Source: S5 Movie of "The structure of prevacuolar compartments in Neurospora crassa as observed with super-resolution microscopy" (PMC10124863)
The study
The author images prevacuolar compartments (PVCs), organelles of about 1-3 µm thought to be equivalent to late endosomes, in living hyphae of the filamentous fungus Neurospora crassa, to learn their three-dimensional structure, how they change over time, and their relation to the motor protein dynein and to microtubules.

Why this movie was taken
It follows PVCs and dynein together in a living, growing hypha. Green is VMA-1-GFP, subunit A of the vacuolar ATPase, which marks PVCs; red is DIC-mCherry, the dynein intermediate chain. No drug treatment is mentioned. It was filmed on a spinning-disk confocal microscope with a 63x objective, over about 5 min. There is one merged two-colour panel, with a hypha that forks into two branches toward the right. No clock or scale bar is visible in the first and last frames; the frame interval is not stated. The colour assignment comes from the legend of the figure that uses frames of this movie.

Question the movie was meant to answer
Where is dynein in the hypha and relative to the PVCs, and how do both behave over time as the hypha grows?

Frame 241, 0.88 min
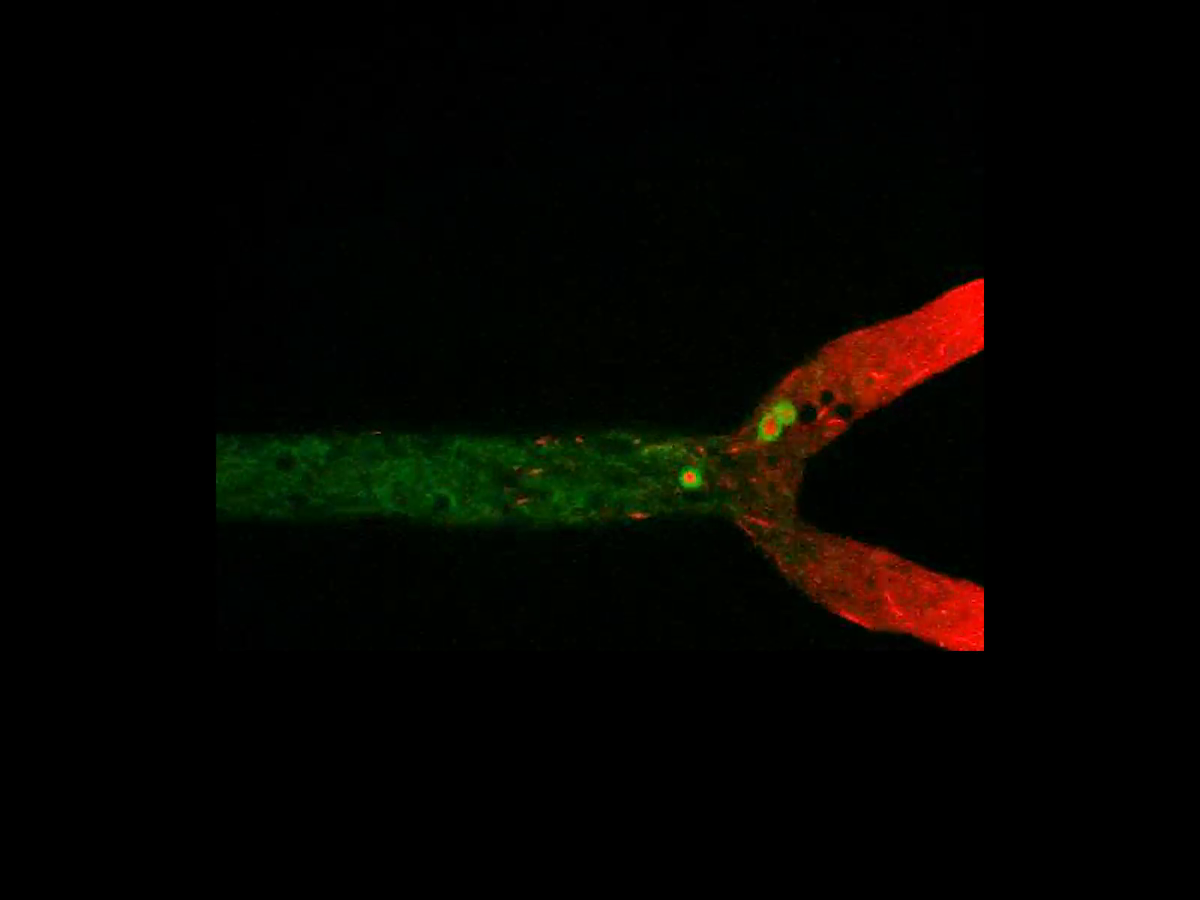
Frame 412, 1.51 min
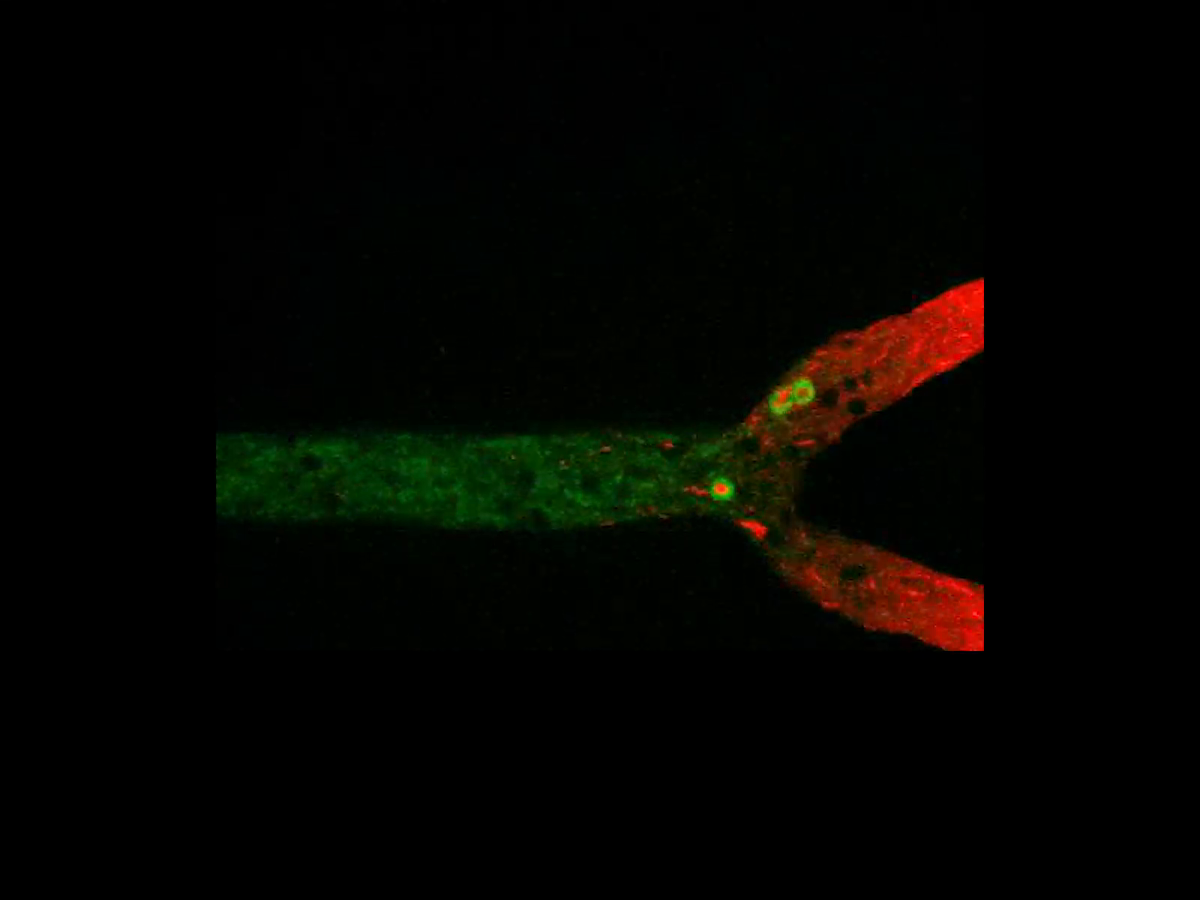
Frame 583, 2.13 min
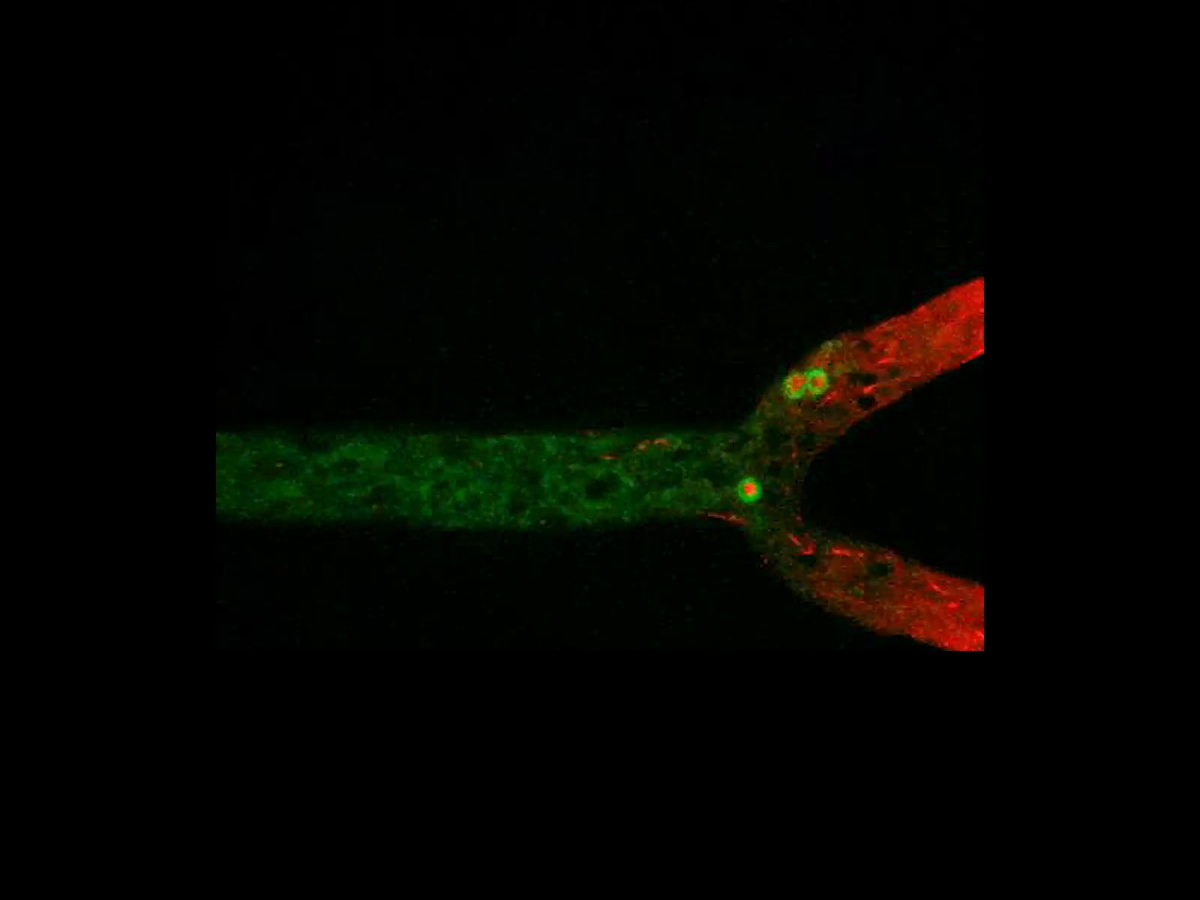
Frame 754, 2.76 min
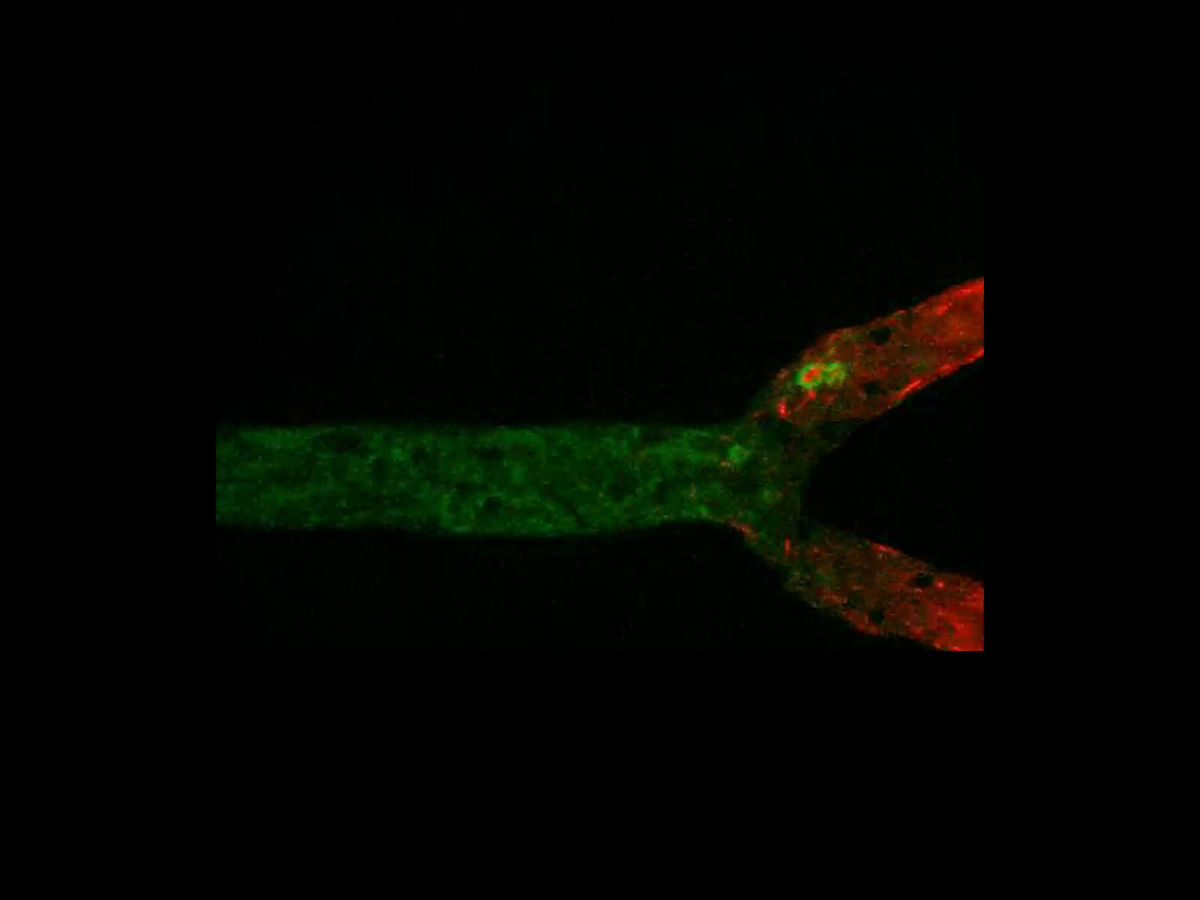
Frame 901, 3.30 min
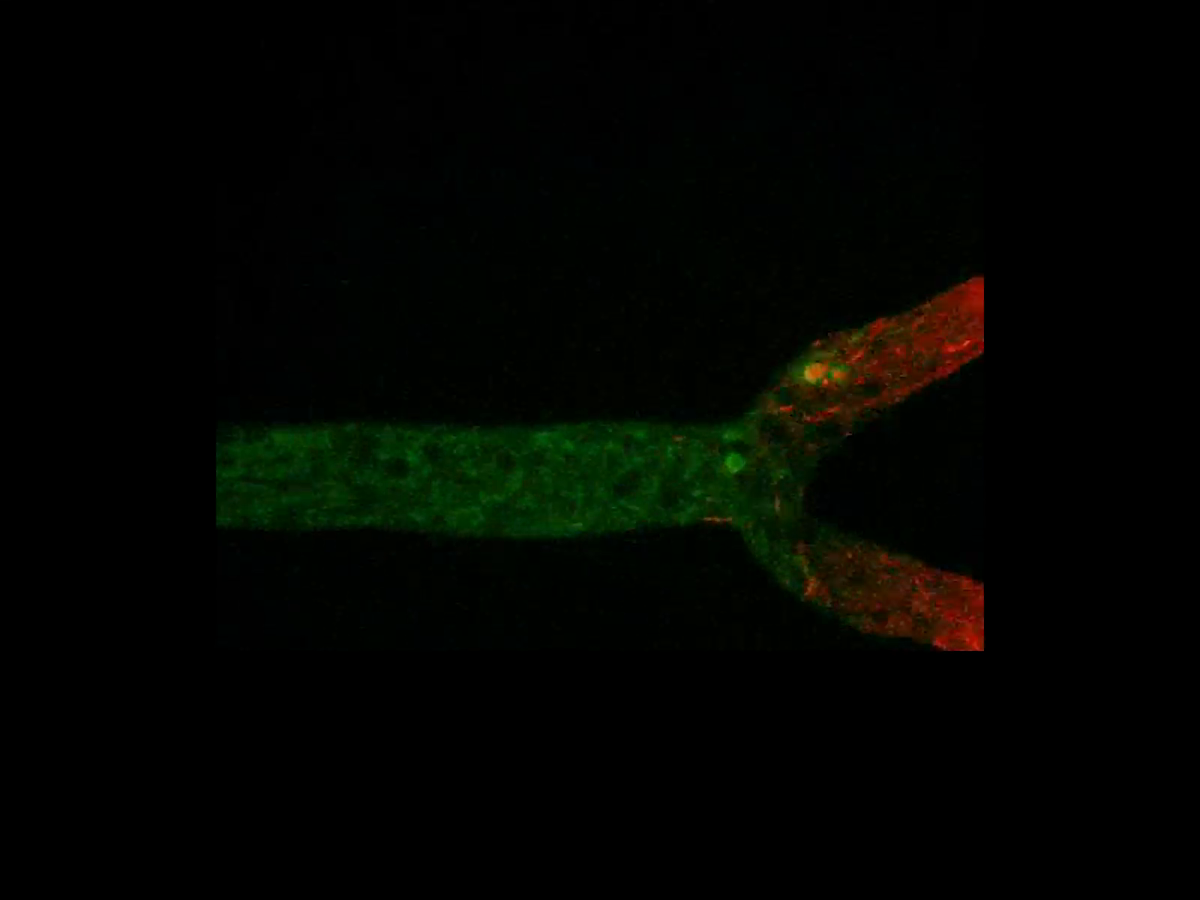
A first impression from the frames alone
Red cores in the PVC pair persist while cytoplasmic DIC-mCherry around them collapses. Diffuse DIC-mCherry at the branch bases falls to about a tenth according to the notes, yet both paired PVCs still show strong cores at 4.0-4.9 min. The leading core even looks clearer than it did at 0.5-1.4 min. If bleaching caused most of the cytoplasmic loss, cores in the same illuminated field should fade comparably unless they are saturated or the fluorophore is better protected. The contrast suggests a core pool that does not exchange with cytosolic dynein, and a cytoplasmic fall that is largely displacement of dynein-rich cytoplasm. This separates two pools carrying the same tag.

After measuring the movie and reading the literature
Dynein clumps outlast the dynein haze around them
In one growing fungal hypha, dynein clumps inside two neighbouring late-endosome-like compartments kept roughly four fifths of their brightness while the diffuse dynein beside them fell to about two fifths; why this happens, and whether the clumps exchange dynein with their surroundings, is untested.

Prevacuolar compartments (PVCs) in Neurospora often enclose clumps of dynein. The first reader saw clumps in a PVC pair persist while the red haze around them disappeared, and inferred a non-exchanging pool and displacement rather than bleaching. The tests that would decide this, photobleaching a core and a bleaching control, cannot be run on this movie, and my shift-versus-bleach fit was partly against displacement: one branch fitted pure exponential loss.

The contrast itself is seen, in 2 of 2 measurable PVCs of one hypha. In frames showing a VMA-1 ring, core peaks late in the movie were 0.78 of their middle-period value in both, while cytoplasm beside them was 0.39. Cores outlast cytoplasm against all four earlier baselines, but by different margins: 0.82 and 0.90 against 0.54 from the start, 0.66 and 0.89 against 0.42 from the trailing core's brightest window. Restoring 40 counts of black level shrinks the contrast to 0.82 against 0.63.

Three details need correction. The tenfold loss applies to fixed places at the branch bases, not to cytoplasm near the travelling PVCs. The cores do fade, by about 10-35%. The leading core's later clarity is mostly focus, which jumps at frames 904 and 946. The third PVC is saturated when in focus and shows no ring afterwards, so it is only a lower bound.

Comets carry the same tag without an enclosing compartment. They halve in number, and their amplitude falls to 0.70-0.93 depending on the measure; an earlier top-8 measure gives about 0.65. Cores and comets thus fade by similar amounts, less than the haze. This limits bleaching unless bound pools are refilled, and it weakens the non-exchange argument: tight binding can keep a structure bright while it exchanges.

The haze forms a gradient rising toward the tips, whose level sets move tipward, as expected if the dynein-rich zone follows the growing tip. Flow past the PVCs is insufficient, because the pair moves at roughly cytoplasmic speed where this could be measured. I favour tip-following displacement with some bleaching at about 0.55, as inference.

The source paper reports the clumps, tip enrichment and PVCs keeping position relative to the tip. Fig 4 shows cores at 287 s, Fig 5 the clumps, Fig 6L-N a clump surviving benomyl. It does not compare the pools over time. No other opened movie is a dynein time series. What is new is a small measurement; kinetic separation remains untested.

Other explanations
Rivals overlap, so probabilities do not sum to one.
1. Non-exchanging core pool (first reader), 0.25. For: core excess changes little; a clump survives benomyl in Fig 6L-N. Against: comets hold brightness comparably without being enclosed, so retention does not require non-exchange; tight binding with exchange predicts the same. No exchange test exists.
2. Mostly bleaching, with bound pools protected or refilled, 0.3. For: every red region declines while green is nearly steady, and the lower branch fits exponential loss. Against: both bound pools lose only about 10-30%; comets could, however, draw on unbleached dynein.
3. Display artefact, 0.1. For: black subtracted, gamma unknown; a 40-count offset shrinks the contrast to 0.63 against 0.82. Against: it does not abolish it, and B is unsaturated.
4. Focus alone, 0.05. It explains the 'clearer' leading core and probably C's dimness, but not the ring-selected result.
5. Cleaved mCherry or autofluorescence in the cavity, 0.1, untested. Green bleed-through is unlikely, since ring D has no red core.

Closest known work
PMC10124863 (source, opened) is nearest: same movie, clumps in PVCs, tip enrichment and clump survival in benomyl. Left as new: only the measured difference in retention between cores and adjacent cytoplasm, in two PVCs.
PMC7649786 (opened, passages): in Aspergillus nidulans dynein forms plus-end comets near the hyphal tip. Same: bound dynein at the tip. Differs: no PVC clumps in the passages read.
PMC3741187 (not opened, abstract only): Neurospora MTB-3 comets moving mainly to the apex; not dynein.
References [4, 22, 23] of the source paper, where dynein and dynactin in PVCs were first described, were not found, so an earlier turnover test there cannot be excluded.

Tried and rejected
Third PVC as counter-example: late dimness read as out of plane, in-focus frames saturated, so it neither supports nor refutes beyond a lower bound. First tracker merged A and B and lost C; replaced by anchored tracks. Shift-versus-bleach fit: not decisive and partly against displacement. Flow ahead of the pair: 0 and 1 usable matches after frame 1000. Comet ratio of 0.90 from a floor of 30: biased upward by the floor, replaced by a range over floors and top-rank measures; a top-8 median in a check gives 102-109 at frames 150-450 to 69 at the end, about 0.65, against the reading. Fixed discs without ring selection mixed focus with intensity.

